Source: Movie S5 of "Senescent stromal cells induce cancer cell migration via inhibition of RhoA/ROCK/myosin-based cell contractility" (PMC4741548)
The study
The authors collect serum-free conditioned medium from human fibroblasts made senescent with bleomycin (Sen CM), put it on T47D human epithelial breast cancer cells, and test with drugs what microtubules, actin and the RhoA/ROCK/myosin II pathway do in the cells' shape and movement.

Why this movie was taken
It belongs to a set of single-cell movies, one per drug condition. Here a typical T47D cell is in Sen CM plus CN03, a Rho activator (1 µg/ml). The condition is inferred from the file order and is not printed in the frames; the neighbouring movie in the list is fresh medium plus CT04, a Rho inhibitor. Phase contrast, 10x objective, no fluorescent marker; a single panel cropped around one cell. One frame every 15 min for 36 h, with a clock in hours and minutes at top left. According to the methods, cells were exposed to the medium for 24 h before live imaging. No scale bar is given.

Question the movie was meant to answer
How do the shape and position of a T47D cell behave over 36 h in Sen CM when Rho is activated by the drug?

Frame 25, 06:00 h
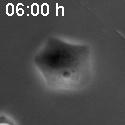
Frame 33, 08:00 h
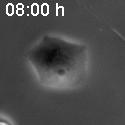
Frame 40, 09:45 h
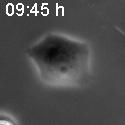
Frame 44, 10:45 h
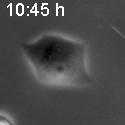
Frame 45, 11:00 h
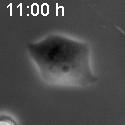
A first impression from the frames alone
Inward-bowed edges give way to outward-curved ones and a larger footprint during presumed continuous Rho activation. Seen: the cell has straight or inward-bowed edges at 06:00-12:45. One flank bulges from 16:15, most of the outline is convex by 24:30-28:00, and the outlined area is about a quarter larger by 36:00. Established: stronger actomyosin pull between fixed adhesions should keep free edges concave, and cells can reduce the level of activated Rho GTPases, for example through proteasomal degradation. Inference: Rho output or line tension may decline over a day despite the activator, or the cell may grow, gain adhesion or flatten. A slow escape from Rho activation would affect how any 36 h endpoint is read. There is one cell, the condition is inferred, and the halo blurs the edge.

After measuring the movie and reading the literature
Angular cancer cell slowly spreads into a disc
One breast cancer cell, presumably kept under a Rho-activating drug, changed over 36 hours from an angular shape with some inward-bowed edges to a larger, rounder one; since an undrugged cell in the same paper also spreads from an angular shape into a disc, the change alone does not show that the drug's effect faded.

The cause is untested: there is one CN03 movie, one measurable cell in it, no matched control and no Rho, myosin or force record over time. The radial test that would separate edge advance from corner retraction failed.

What is seen is real. The cell starts compact and angular. The top-right flank moves from 1.7 px inward at 06:00 to 2.7 px outward at 24:30. The right flank moves from 1.8 px inward at 12:45, through straight at 16:00, to 2.6 px outward at 18:00. The lower-left flank goes from straight to convex after 24:30. Stage jitter is about 1 px and scratch contrast is similar from 6 to 33 h. The footprint grows 26 or 32% by two methods, in steps. The corners are rearranged: one apex disappears and a lower-right corner forms at 9-11 h, so curvature is not read between constant anchors.

Several measurements complicate a simple story. Whole-outline solidity changes little, circularity dips before it rises, area was already rising before 6 h, and most halo fading comes after 30 h, long after the curvature change.

The reader offered two readings: declining Rho output, or growth, adhesion and flattening. The second is favoured. In fresh medium, one of six measured cells goes from a compact, cornered shape to a flat disc with 2.25 times the mask area, and another grows 34%; four change little or shrink. This shows that such spreading needs no drug. It is weak as a control, because none of the six was measured to be inward-bowed first and the medium differs. A large fall in Rho would be expected to look different: the low-Rho cells viewed, one in Sen CM and one with the Rho inhibitor, are elongated with tails and concave sides. The paper's 48 h CN03 cells are round with higher traction, and the pictured RhoA-Q63L cell is broad and mostly convex.

A partial decline stays open. CNF toxins, the family on which this class of activator is based (established knowledge), can lead to depletion of Rho, including in MCF7, and the paper measured RhoA only in fresh medium and Sen CM. Curvature alone cannot settle it, because arcs depend on line and surface tension and adhesion spacing.

My reading, at about 60%, is ordinary slow spreading of one angular cell, possibly helped by CN03-strengthened adhesion. Angular and round forms both appear in Fig. 5. Only the sequence in one cell is unreported. Interest is low.

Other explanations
(1) Rho output or line tension falls despite CN03 (about 15%). For: activated Rho proteins are degraded in many cell types, and a review lists Rho, Rac and Cdc42 depletion by CNF1 in MCF7 breast cells; the inward bow is lost. Against a large fall: low-Rho cells in this paper elongate with tails and concave sides (1 Sen CM cell; 1 FM+CT04 cell), and this cell stays in place without tails. A partial fall is untested and not excluded.
(2) CN03 itself strengthens adhesion and so drives spreading (about 15%). For: larger vinculin adhesions; CNF toxins raise cell-matrix binding and flatten cells. Against: PMC3398657 ties extra spreading to CNF1 and not to RhoA-specific CNFy; an undrugged cell spreads too. Not exclusive of the best explanation.
(3) Growth in volume (about 7%). For: area rises with little halo change between 6 and 20 h. Against: later fading of halo and shading. No volume measured.
(4) Halo or focus artefact (about 3%). Against: flank changes of about 4 px against 1 px jitter with similar scratch contrast from 6 to 33 h. For: contrast falls at the last point, which could affect the final area and halo.

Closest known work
Nearest: PMC4741548 (opened), the same experiment: round endpoint and raised traction under CN03. Left as new: only the time course of edge curvature and area in one cell.
PMC8391736 (opened passages): U2OS; inward arcs have a radius set by line over surface tension and depend on adhesion spacing, and persist without myosin IIA in structured environments, so curvature is not a simple contractility read-out. Other cell type, no Rho activator.
PMC3398657 (opened passages): HeLa; CNF1 and CNFy raise adhesion; extra spreading specific to CNF1. No edge curvature.
PMC3206620 (opened passages): CNFs give stress fibres and extreme flattening; degradation of activated Rho is cell-type specific.
PMC8621085 (opened passages): review of CNF1 effects; spreading, flattening, transient Rho activation, depletion in MCF7. T47D was not searched for.
PMC12527913 and PMC10482382 (search entries only, not opened): convex versus concave edges of epithelial gaps.

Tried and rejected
Brightest-pixel ridge on the right flank (locked onto the interior). Outer-halo contour for concavity (smooths it away) and its earlier version (clips the apron around 22:30-30 h). Right-flank trace at four times discarded. A radial-edge measurement meant to separate edge advance from corner retraction failed with a software error and was not rerun, so that distinction is untested. S1a centre-cell masks at frames 101-131 lose part of the rim. A common event at 24 h, suggested by the neighbour's abrupt change at frames 96-98, rejected because the central cell had changed curvature about 8 h earlier and shows no jump.

